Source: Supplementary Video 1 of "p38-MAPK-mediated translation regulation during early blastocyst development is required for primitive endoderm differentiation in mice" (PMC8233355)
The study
The authors culture mouse preimplantation embryos and use drugs, mainly the p38-MAPK inhibitor SB220025, to ask what p38-MAPK activity does while the blastocyst matures, between embryonic day (E) 3.5 and E4.5. A blastocyst has an outer cell layer (trophectoderm), an inner cell mass and a fluid-filled cavity, inside a capsule, the zona pellucida.

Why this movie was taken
It is a control recording, to be compared with similar recordings of inhibitor-treated embryos. It shows the first set of 16 control embryos (F1 hybrid C57Bl6 x CBA/W), in KSOM medium with amino acids plus the solvent DMSO. Imaging is greyscale transmitted light in a PrimoVision system, with no fluorescent marker. The dish is a 4 x 4 grid of wells, one embryo per well, with rows numbered 1 to 4 at the left. Frames are 10 min apart; the printed clock runs from 12:22 PM on 2/10/20 to 12:02 PM the next day, about 23.7 h. No scale bar is visible.

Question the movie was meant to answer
How do the size, cavity and overall form of each embryo behave over about a day of culture, and how alike are the 16 embryos?

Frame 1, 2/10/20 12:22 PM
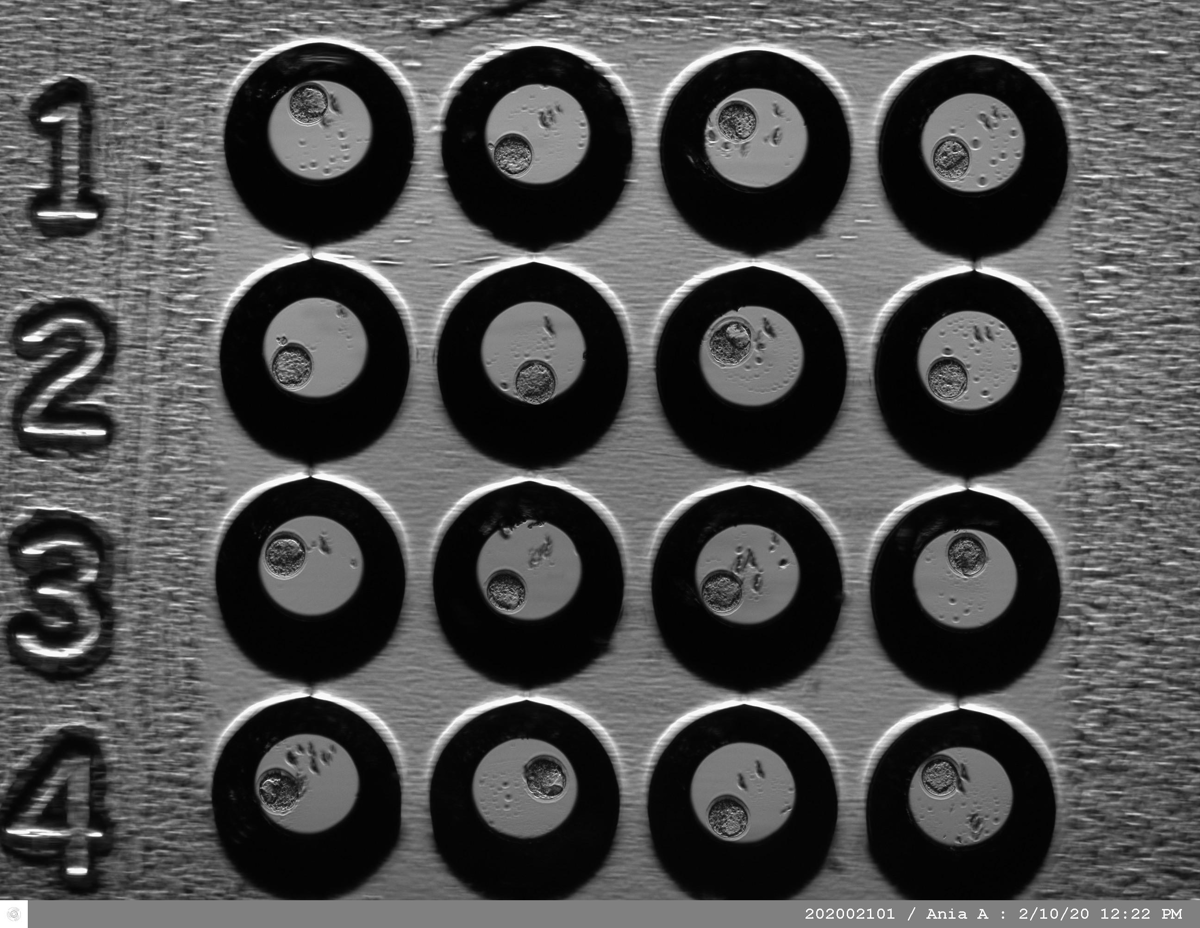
Each well holds one mouse embryo at about E3.5, when the blastocyst is beginning to build its cavity. The trophectoderm is a sealed epithelium: in mouse embryos generally, its basolateral Na+/K+-ATPase sets up the ion gradient, water follows through aquaporins, and tight junctions hold the fluid in (PMC3617173). Pressure then stretches the trophectoderm and thins the zona pellucida, while the inner cell mass sits to one side and sorts into epiblast and primitive endoderm. Leaks or junction failure let the cavity collapse, and pumping refills it. The study asks whether p38-MAPK supports this maturation; these DMSO embryos show what happens with the kinase uninhibited.

At the start, the embryos are small, round and enclosed by their zonae, with a visible gap beneath several of them. Most look densely granular, as in the second embryo of row 2, so their cavities are probably absent, small or hidden in this projection. The third embryo of row 2 and the first two of row 4 are further along, each with a clear region beside the granular cells that is probably an early cavity. The cohort is therefore close in size but not synchronous.

A tiny bead already sits against the second embryo of row 1 and a pair of beads against the first of row 2. These could be debris or the first material escaping through the zona; one frame cannot tell.

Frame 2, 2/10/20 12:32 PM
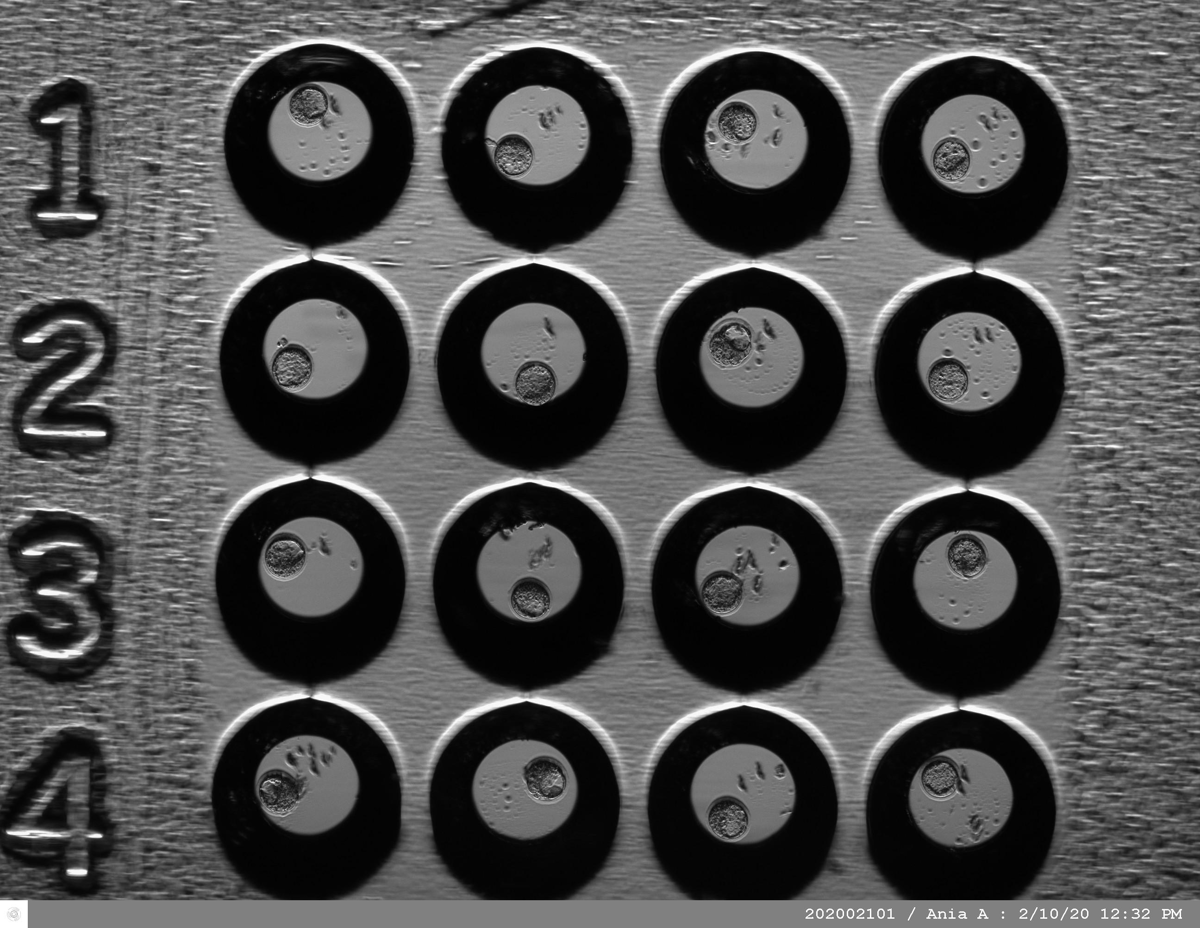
The second embryo of row 1 is probably pushing material out through its zona: the bead beside it has lengthened within ten minutes into a short process pointing away from the capsule. Inert debris would not lengthen while staying in place, so a cell process or bleb from the trophectoderm is more likely. Fertilised mouse embryos carry at least one gap in the zona where the sperm entered and tend to begin hatching there (PMC5911372), which would give such a process a ready exit. The paired beads beside the first embryo of row 2 do not yet change.

The embryos themselves do not measurably expand, and none collapses, which fits filling by continuous ion pumping that shows over hours. The third embryo of row 2 and the first two of row 4 keep their clear regions.

The second embryo of row 3 has shifted along the floor of its well without changing size, and its texture looks different. Preimplantation mouse embryos have no means of crawling inside an intact zona, so it was probably carried or rolled, and the new texture may only be a new viewing angle.

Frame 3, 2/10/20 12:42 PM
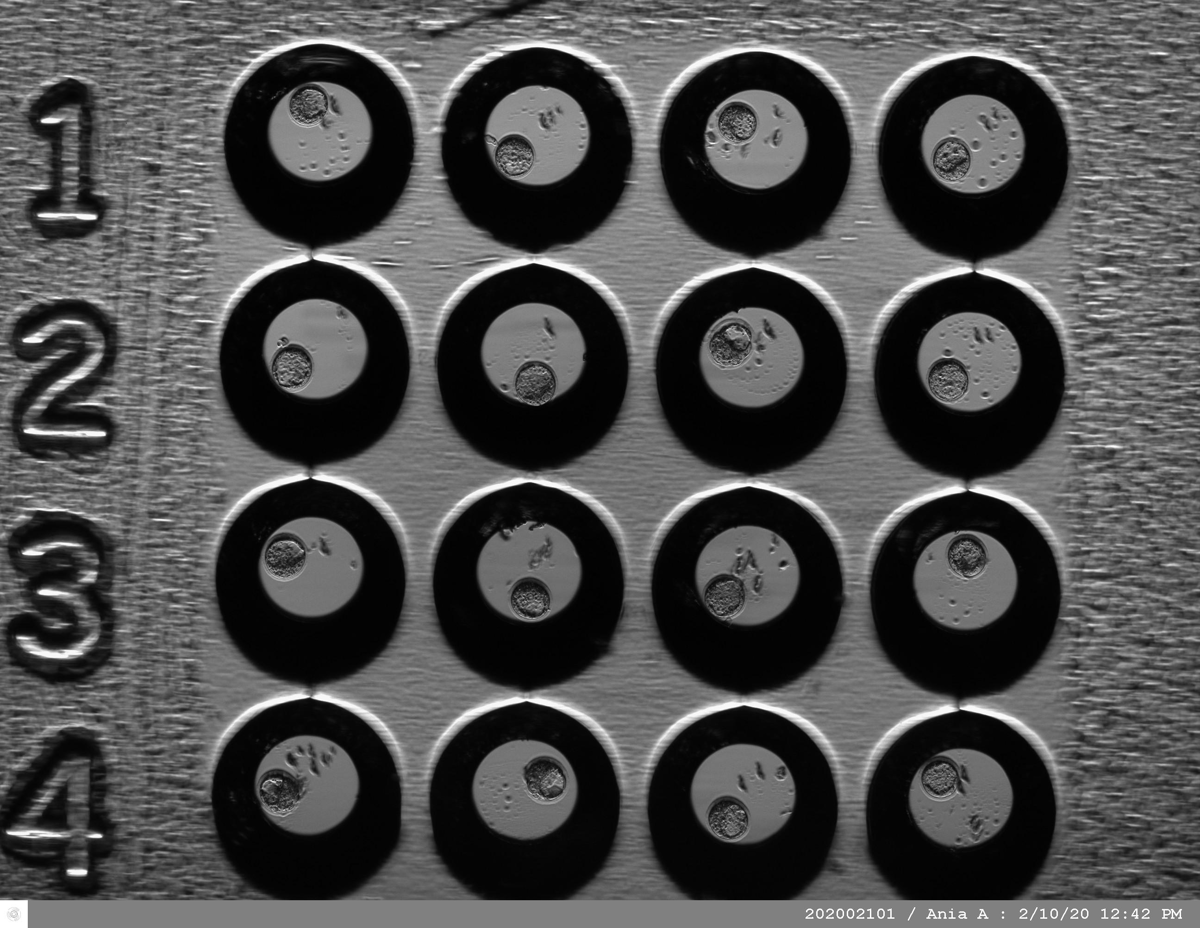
The embryos remain in the same early phase, with no outline clearly growing or shrinking after 20 minutes. Fluid transport may well be under way, but any net gain is too small to stretch the trophectoderm noticeably over ten minutes. The third embryo of row 2 and the second of row 4 again keep their clear regions, which fits cavities held by a reasonably tight epithelium.

The process beside the second embryo of row 1 persists, so it is not a passing particle, and it still points away from the capsule. The beads beside the first embryo of row 2 also stay in place.

The third embryo of row 3 has shifted slightly within its well, and its granular texture looks a little different, while its diameter stays the same. This is probably passive settling or rolling, so the new texture cannot be read as cavity formation. Its neighbour, the second embryo of row 3, now stays where it came to rest, which supports a brief passive displacement rather than sustained movement.

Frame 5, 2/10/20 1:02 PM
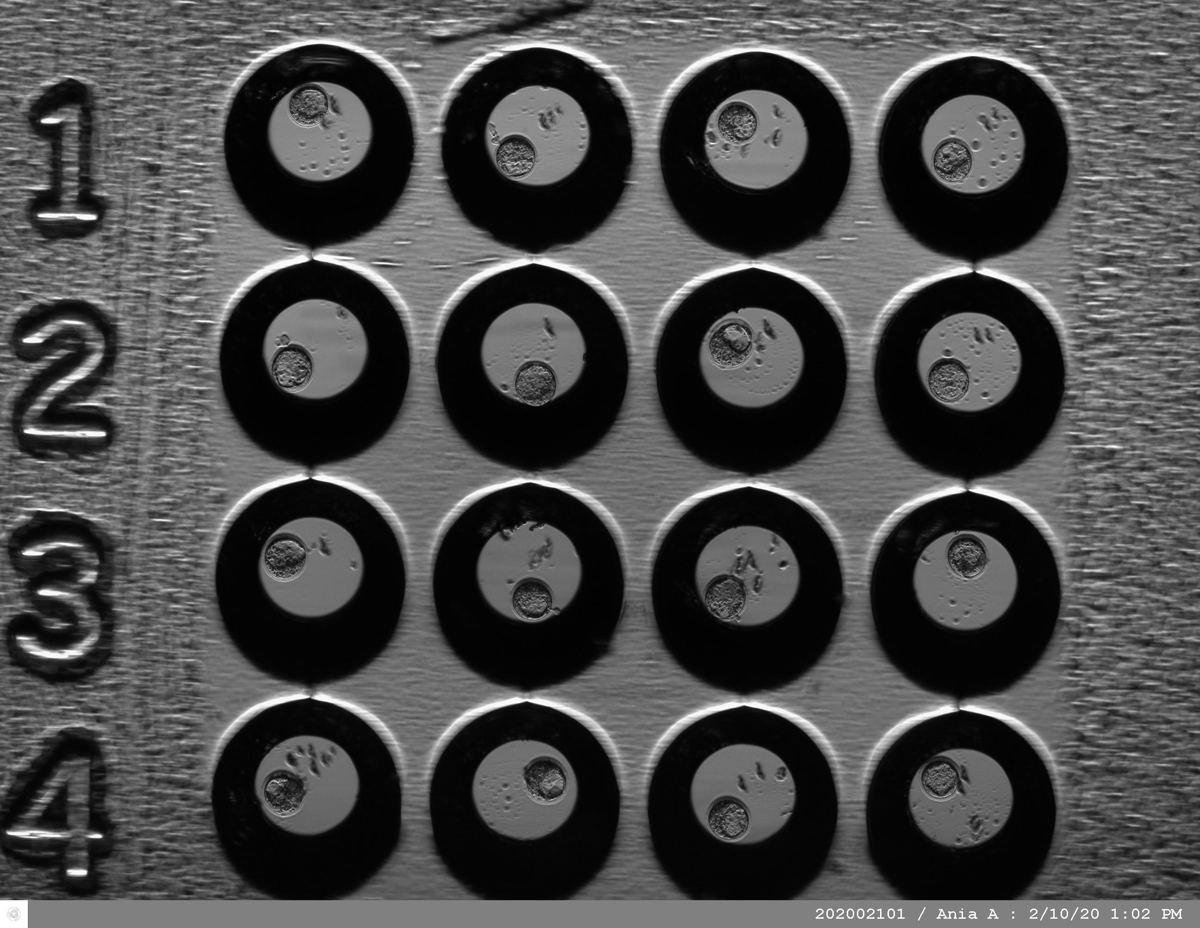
Several embryos are now sending material out through their zonae, although their cavities have barely begun to expand. The process beside the second embryo of row 1 lengthens until it reaches the well wall, the beads beside the first of row 2 swell into a rounded cluster, and new small buds appear on the outer edge of the second and third embryos of row 3. Growth in four embryos within 20 minutes is hard to explain by debris. Trophectoderm processes or blebs escaping through existing gaps, such as the breach left by the sperm, would fit, and the timing suggests that little cavity pressure is needed; extruded or dying cells remain possible.

No outline visibly stretches or collapses, so any fluid gained is still small. The third embryo of row 2 keeps its clear region against the granular cells, and a narrow gap remains beneath its zona, so this cavity is not yet pressing firmly on the whole capsule. The first two embryos of row 4 also keep clear regions. Forty minutes in, the cohort remains similar in size and differs in how clearly a cavity, or an outgrowth, can be seen.

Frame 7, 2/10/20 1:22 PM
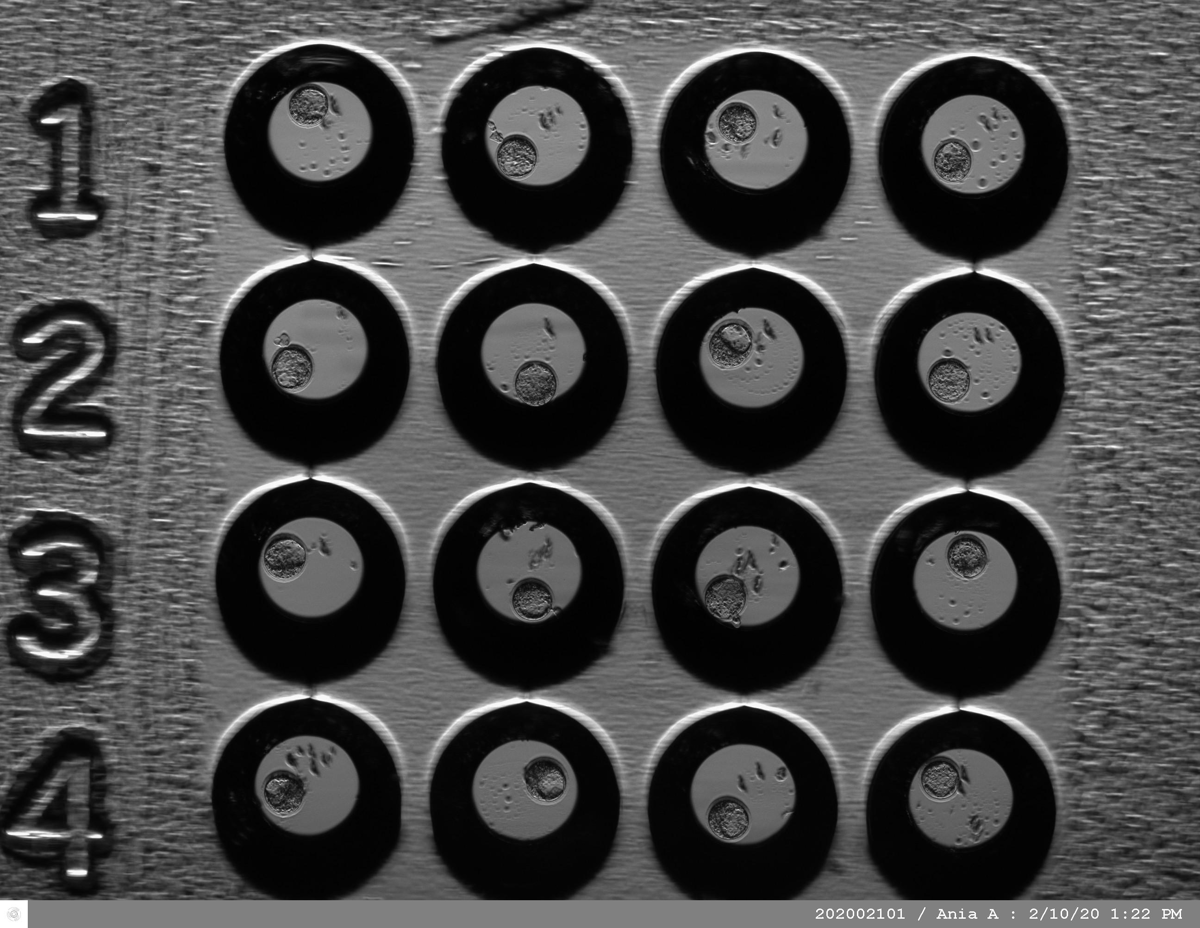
The outgrowths keep developing while the embryos stay nearly the same size. The process from the second embryo of row 1 now has two lobes and reaches the well wall, and the bud on the third of row 3 rounds up into a small vesicle. Material outside the zona is free of its resistance and can swell more easily than the embryo inside, which may be why these parts change fastest.

The third embryo of row 2 probably continues to fill its cavity slowly: the clear region is slightly broader and meets the granular cells along a darker, sharper edge, while the outline is hardly wider. In mouse embryos generally, small fluid pockets merge into one cavity as ions and water enter, and the cells are pushed to one side before the zona has to stretch. The clear region of the second embryo of row 4 also spreads a little. A slight turn could sharpen an edge in one embryo, but similar change in two favours filling.

The other embryos show no clear growth or collapse, and many remain granular. One hour in, the cohort is alike in size but already unlike in cavities and outgrowths.

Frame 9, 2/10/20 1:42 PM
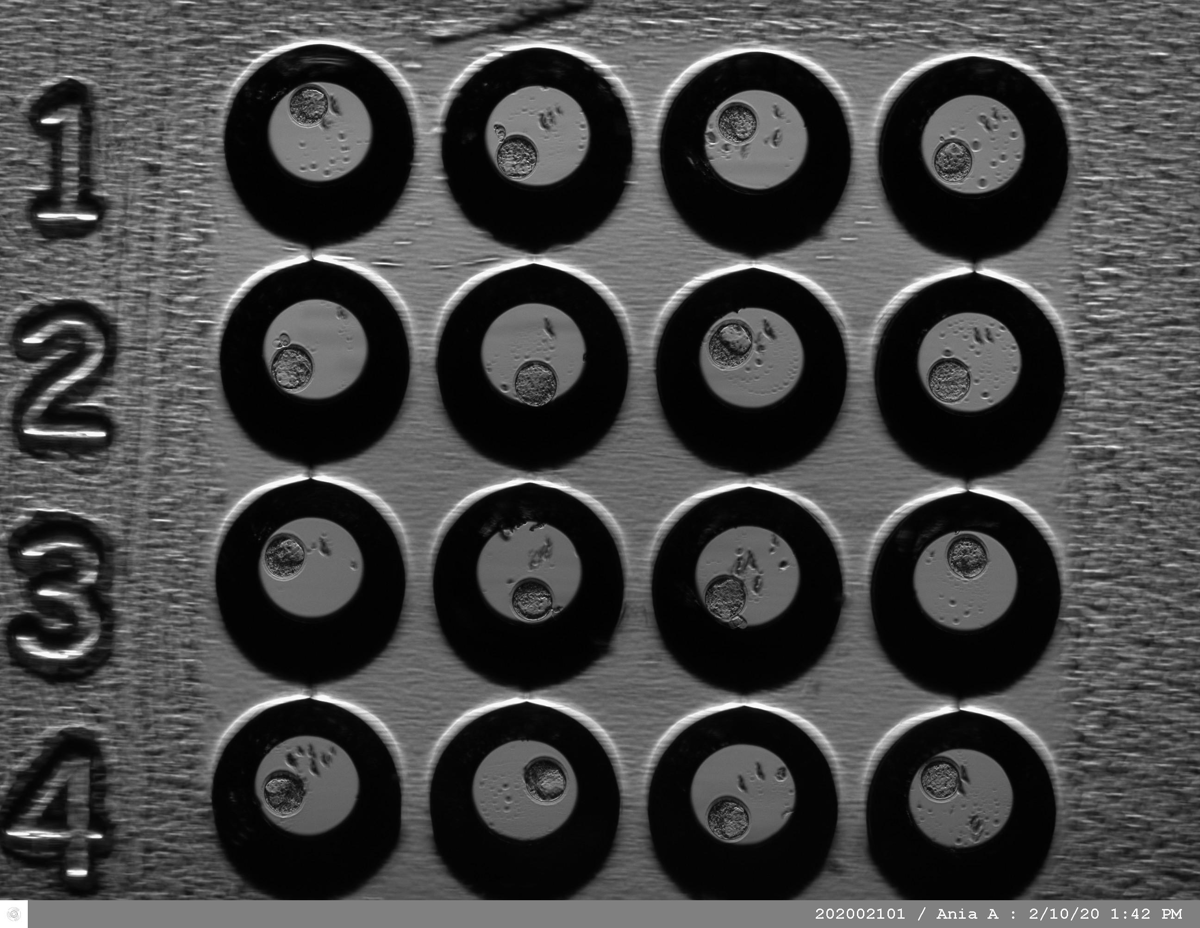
The outgrowths behave like living, contractile material. The process of the second embryo of row 1 draws back from the well wall and gathers into a compact, lobed cluster against the zona, while the vesicle on the third embryo of row 3 enlarges and a new small bud appears on the fourth embryo of row 1. Extension followed by withdrawal fits cell processes or blebs rather than debris, although nothing here identifies the cells.

Filling probably continues in the embryos with visible cavities. The clear regions of the third embryo of row 2 and the second of row 4 remain, and the latter is larger than an hour ago, with the granular cells pressed to the other side. The fourth embryo of row 1 now shows a paler area within its granular cells, and the first and second of row 3 look paler on one side, so small cavities are probably forming there, though a turn could also reveal them.

No embryo collapses, and growth over 20 minutes is too small to separate from a slight turn. At 80 minutes the cohort remains alike in size but uneven in visible cavity formation.

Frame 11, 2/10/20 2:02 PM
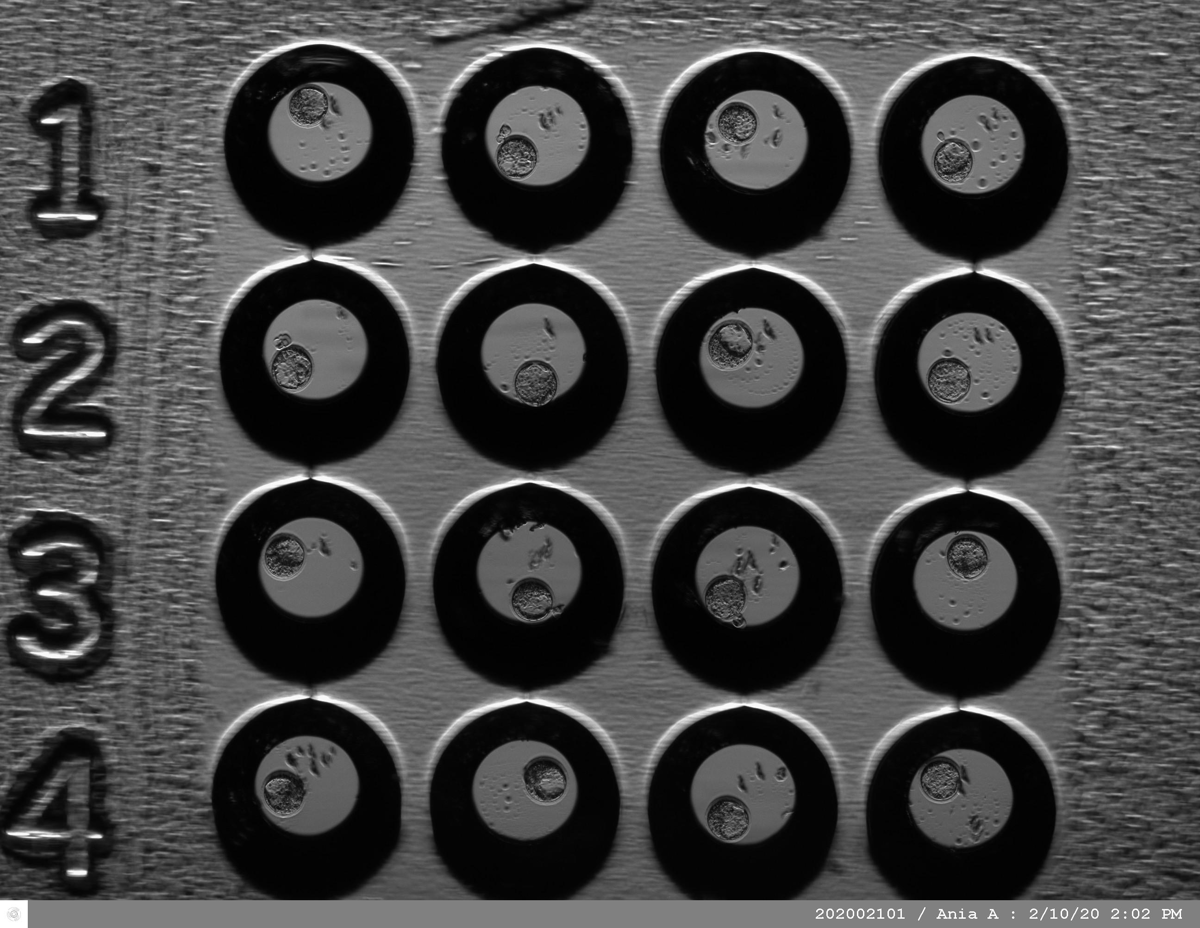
Cavity filling is now recognisable in more embryos, even though the outlines have scarcely widened at 100 minutes. In the third embryo of row 2 the clear region occupies about half of the embryo and its border has advanced into the granular cells compared with the start; in the second of row 4 it has also grown. Paler regions beside granular cells are visible in the first embryo of row 4, the second and fourth of row 1 and the second of row 3. The trophectoderm is probably moving fluid inward and displacing the cells first, using up the space beneath the zona before the capsule has to stretch. The border of the cavity in the third embryo of row 2 is uneven, as cells beside a cavity under little pressure can bulge into it.

Outgrowth proceeds in parallel. The bud on the fourth embryo of row 1 swells into a clear oval vesicle within 20 minutes, and the cluster beside the first of row 2 is several times larger than at the start. Both sit against the zona, which favours escape through a small gap over drifting debris.

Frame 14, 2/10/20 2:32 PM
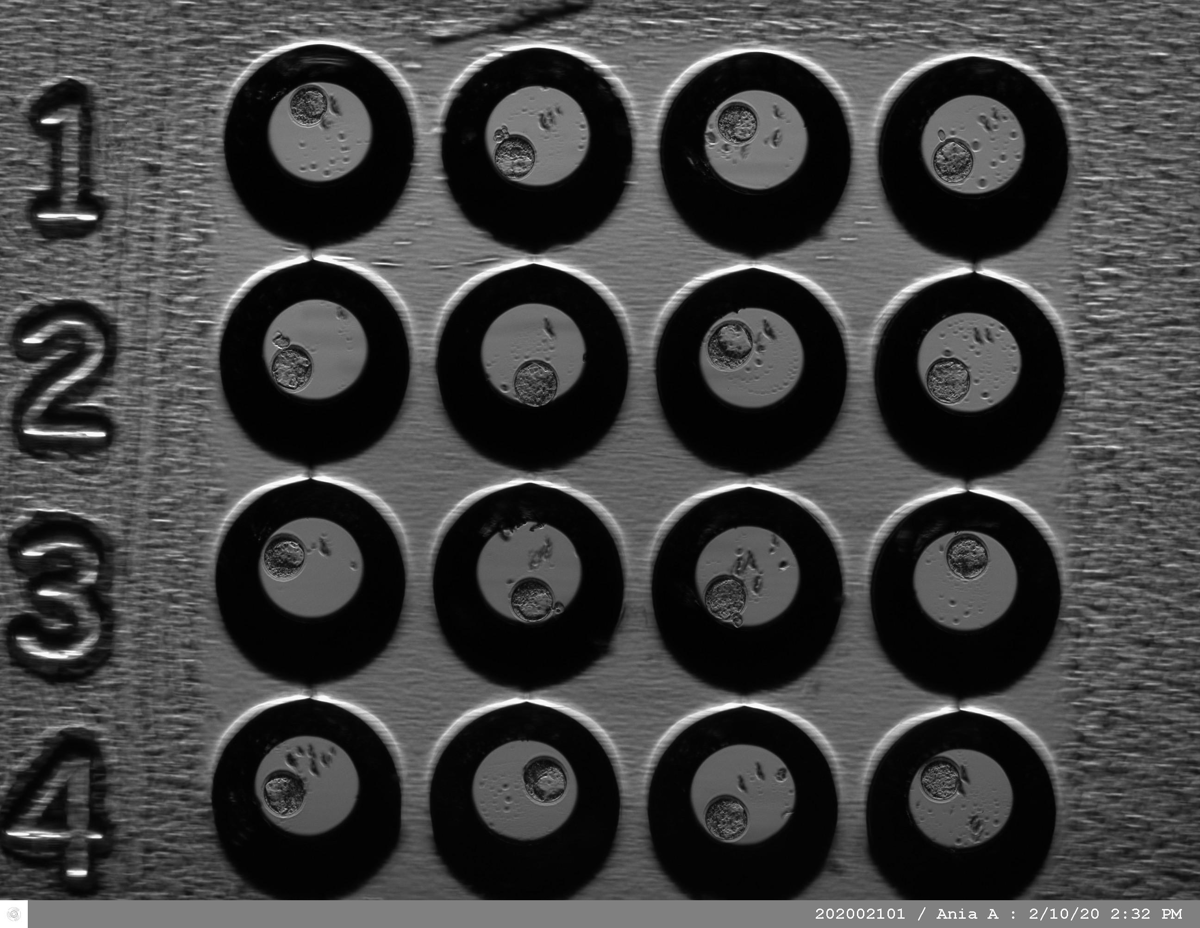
Early cavities are slowly enlarging in several embryos at 130 minutes. In the second embryo of row 4, whose clear region has been present since the start, the smooth pale area is now broader and more sharply outlined, and the granular cells form a crescent at one side. The third embryo of row 2 also keeps a larger clear region than at the beginning, with an irregular border. Their trophectoderm is probably gaining fluid on balance, and the cells are displaced before the zona has to stretch.

Outlines are beginning to follow: the fourth embryos of rows 1, 2 and 3 fill their zonae a little more completely than at the start, so the space beneath the capsule narrows. This is a change of only a few percent, near the limit of what can be seen here.

The outgrowths on the second embryos of rows 1 and 3, the first of row 2, the third of row 3 and the fourth of row 1 all persist and stay attached, and the one on the second of row 3 rounds up. No embryo visibly collapses.

